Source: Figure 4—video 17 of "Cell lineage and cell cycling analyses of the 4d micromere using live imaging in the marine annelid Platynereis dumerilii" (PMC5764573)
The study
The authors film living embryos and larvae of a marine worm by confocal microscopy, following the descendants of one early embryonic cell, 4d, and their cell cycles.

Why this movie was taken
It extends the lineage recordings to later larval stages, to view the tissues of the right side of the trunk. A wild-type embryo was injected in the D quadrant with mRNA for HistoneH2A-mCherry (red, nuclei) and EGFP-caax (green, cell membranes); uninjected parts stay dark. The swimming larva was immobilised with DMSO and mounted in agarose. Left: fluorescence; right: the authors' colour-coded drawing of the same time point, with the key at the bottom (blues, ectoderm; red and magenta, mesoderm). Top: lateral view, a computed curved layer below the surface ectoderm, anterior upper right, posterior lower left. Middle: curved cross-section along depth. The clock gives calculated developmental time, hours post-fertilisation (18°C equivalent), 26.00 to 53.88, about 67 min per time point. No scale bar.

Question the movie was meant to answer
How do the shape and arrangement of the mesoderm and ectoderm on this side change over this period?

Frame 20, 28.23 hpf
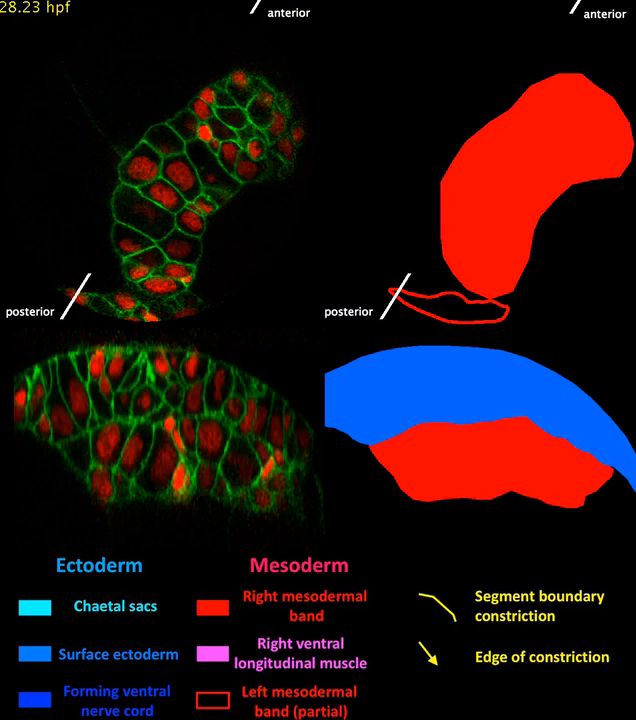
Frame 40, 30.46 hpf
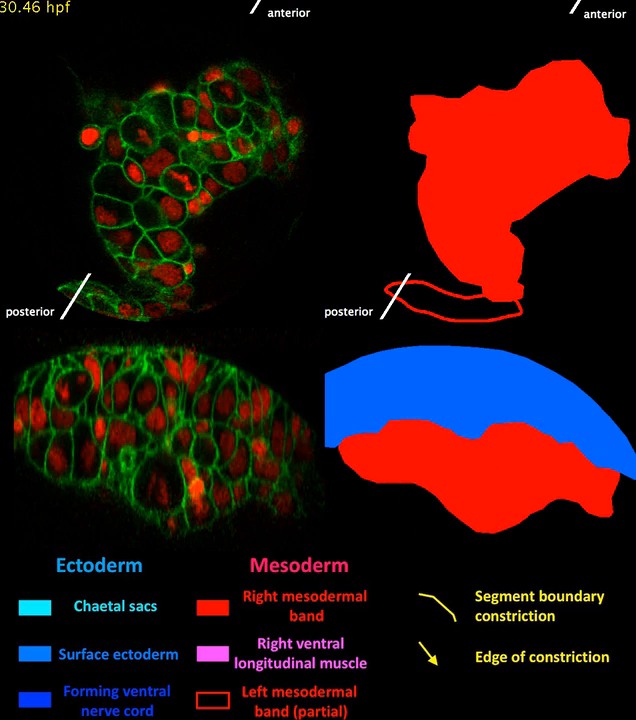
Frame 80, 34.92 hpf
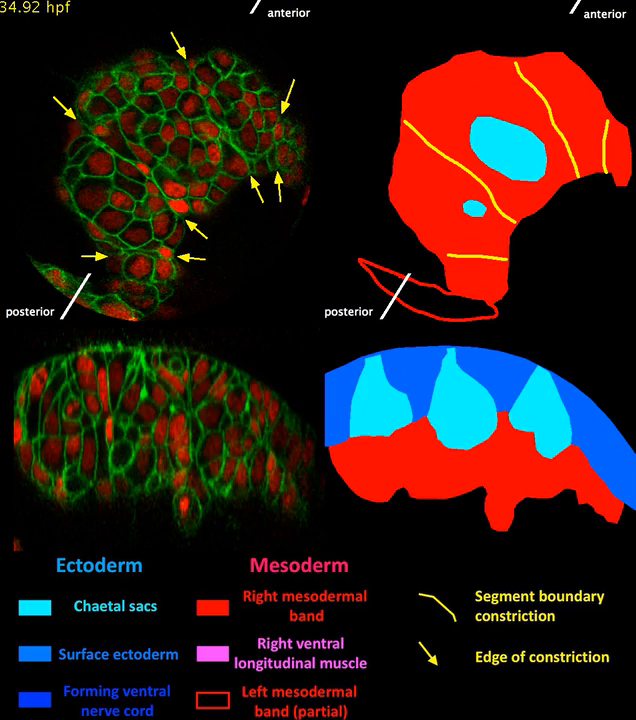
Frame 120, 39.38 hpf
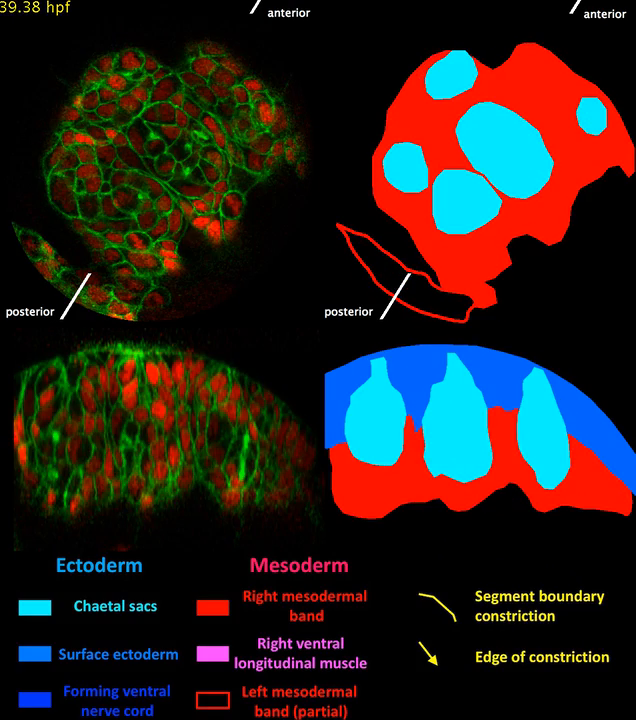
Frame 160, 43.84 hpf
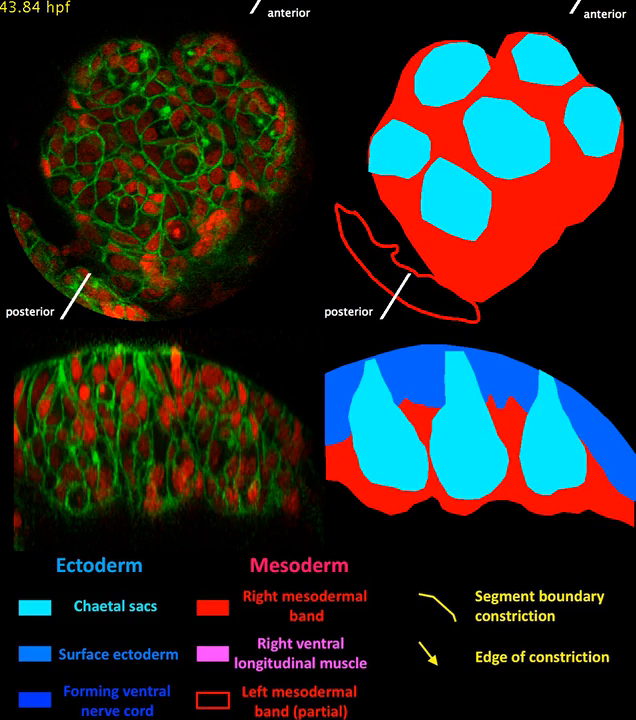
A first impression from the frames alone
A small anterior mesodermal block without a chaetal sac gets its own transient constriction. At 33.80 hpf two anterior constrictions are marked together. One separates the anterior block from the middle one, and a short one cuts off a small mesodermal tip further forward. The short one is still marked at 34.92 and 36.04 and is gone at 37.15, while the other boundaries are still drawn. No sac ever appears in the tip, and the three sac pairs lie in the three blocks behind it. The notes count only three segments and leave this block unexplained. In other work on Platynereis a cryptic, chaeta-less anterior segment has been described, so the tip may be its mesodermal part, briefly bounded and then merged or moved out of the plane. That identity is inference.

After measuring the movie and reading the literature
Worm's known hidden front segment, faintly outlined
In one worm larva the authors briefly draw a short boundary in front of the first bristle-bearing segment; the tip beyond it probably belongs to the bristle-less hidden segment their paper already describes, and the boundary itself does not stand out in the fluorescence.

The larva of Platynereis carries three bristle-bearing segments, and the finding asks about a small piece of mesoderm in front of them that the authors briefly fence off with a short line. No cell was traced into this tip and no segment marker was imaged, so its identity is untested. The line is real as a drawing: it is present at 33.80, 34.92 and 36.04 hpf, 3 of 26 time points in one larva, and missing at 37.15, when three longer boundaries are still drawn. One of these moments is printed in the paper.

The fluorescence is less generous. For each drawn boundary I asked how continuous the membrane signal is along it, compared with the same shape dropped at random in the tissue. The longer boundaries scored at the 92nd to 100th percentile in 10 of 10 cases, so the test can see a boundary. The short one scored at the 70th to 75th in 3 of 3. A membrane does peak near it in two of the three images, and its score is slightly higher than in most unmarked images, so a weak boundary is possible. By eye, blurred tip cells are present before the line is drawn and after it is removed. The tissue does not show a boundary clearly forming and dissolving. Later the anterior bristle sac grows over the place, and the tip is lost from view.

What is the tip? The first reader thought three segments were counted. The figure labels count three, but the paper's text describes a fourth, cryptic anterior segment without bristles that joins the head, and a block of mesoderm from the cell 5ml just in front of the other three. Its figures and a lineage movie show that clone in one embryo, and a summary cartoon draws it as a thinner strip in front of segment 1. The legend for this movie says each mesodermal block corresponds to a traced clone. Other papers describe the same hidden segment.

The best reading, about 55% likely and inferred, is that the tip includes cryptic-segment mesoderm. The rivals are the grazing edge of the curved layer, and non-segmental mesoderm from 3ml and 4ml, which drifts forward. None is excluded. The other movies opened could not test the boundary.

The hidden segment, its mesodermal block, the short line and the brief constrictions are all in the source paper. What is left is a name for this tip and the earlier disappearance of one drawn line in one larva, which is weak. Interest is low.

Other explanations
1. Layer edge: the line follows ordinary cell borders where the curved layer grazes the front of the tissue, and the tip is the front of segment 1. About 0.28. For: 70th-75th percentile continuity in 3 of 3 images, blurred tip, smooth taper without a waist at frame 105, where that measure has no arrows. Against: the authors drew it at three successive time points, and the first segment-1 sac appears behind it.
2. Non-segmental anterior mesoderm from the 3ml/4ml equivalents, which drift forward out of the paper's imaged volume and are marked '?' in Figure 8B. About 0.13. It would also lie in front without a sac; nothing here separates it from 5ml.
3. A true boundary that forms and dissolves by merging with segment 1 or the head. About 0.04. For: the mark goes while the others stay, and its score is slightly higher at marked times. Against: it never exceeds ordinary borders, and tip cells look alike before and after.

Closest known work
PMC5764573 (opened in part; nearest, the source): same larva, printed short line, four segmental mesoderm blocks and transient constrictions. Left as new: only the naming of this tip and the order in which drawn lines disappear.
PMC3027123 (opened): a fourth larval segment that never develops chaetae and bears the anterior tentacular cirri, citing Steinmetz et al.; no live mesoderm boundary in the passages read.
PMC12387772 (opened): segment 0 in the three-day larva shares neuron and muscle types with segments 1-3; later, fixed stage.
PMC5167519 (opened, searched for cryptic-segment terms): larval muscles; nothing on this boundary in the passages returned.
Steinmetz 2011, Saudemont 2008 and Brunet 2015 were seen only as citations.

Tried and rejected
Tissue width as a test of constriction: in marked frames the notches coincide with masked arrowheads. Minimal-cost membrane paths: no positive control, partly cut by arrows; tip paths ranked 0.35-0.50 at marked and 0.28-0.89 at unmarked times. First matched-shape test: arrow pixels were filled in rather than excluded, so it was rerun. Cross-section: I could read no tip boundary at the front edge. Other movies: no layer showing the tip. Not possible: full-depth reconstruction, cell tracking at 67 min intervals, marker staining.

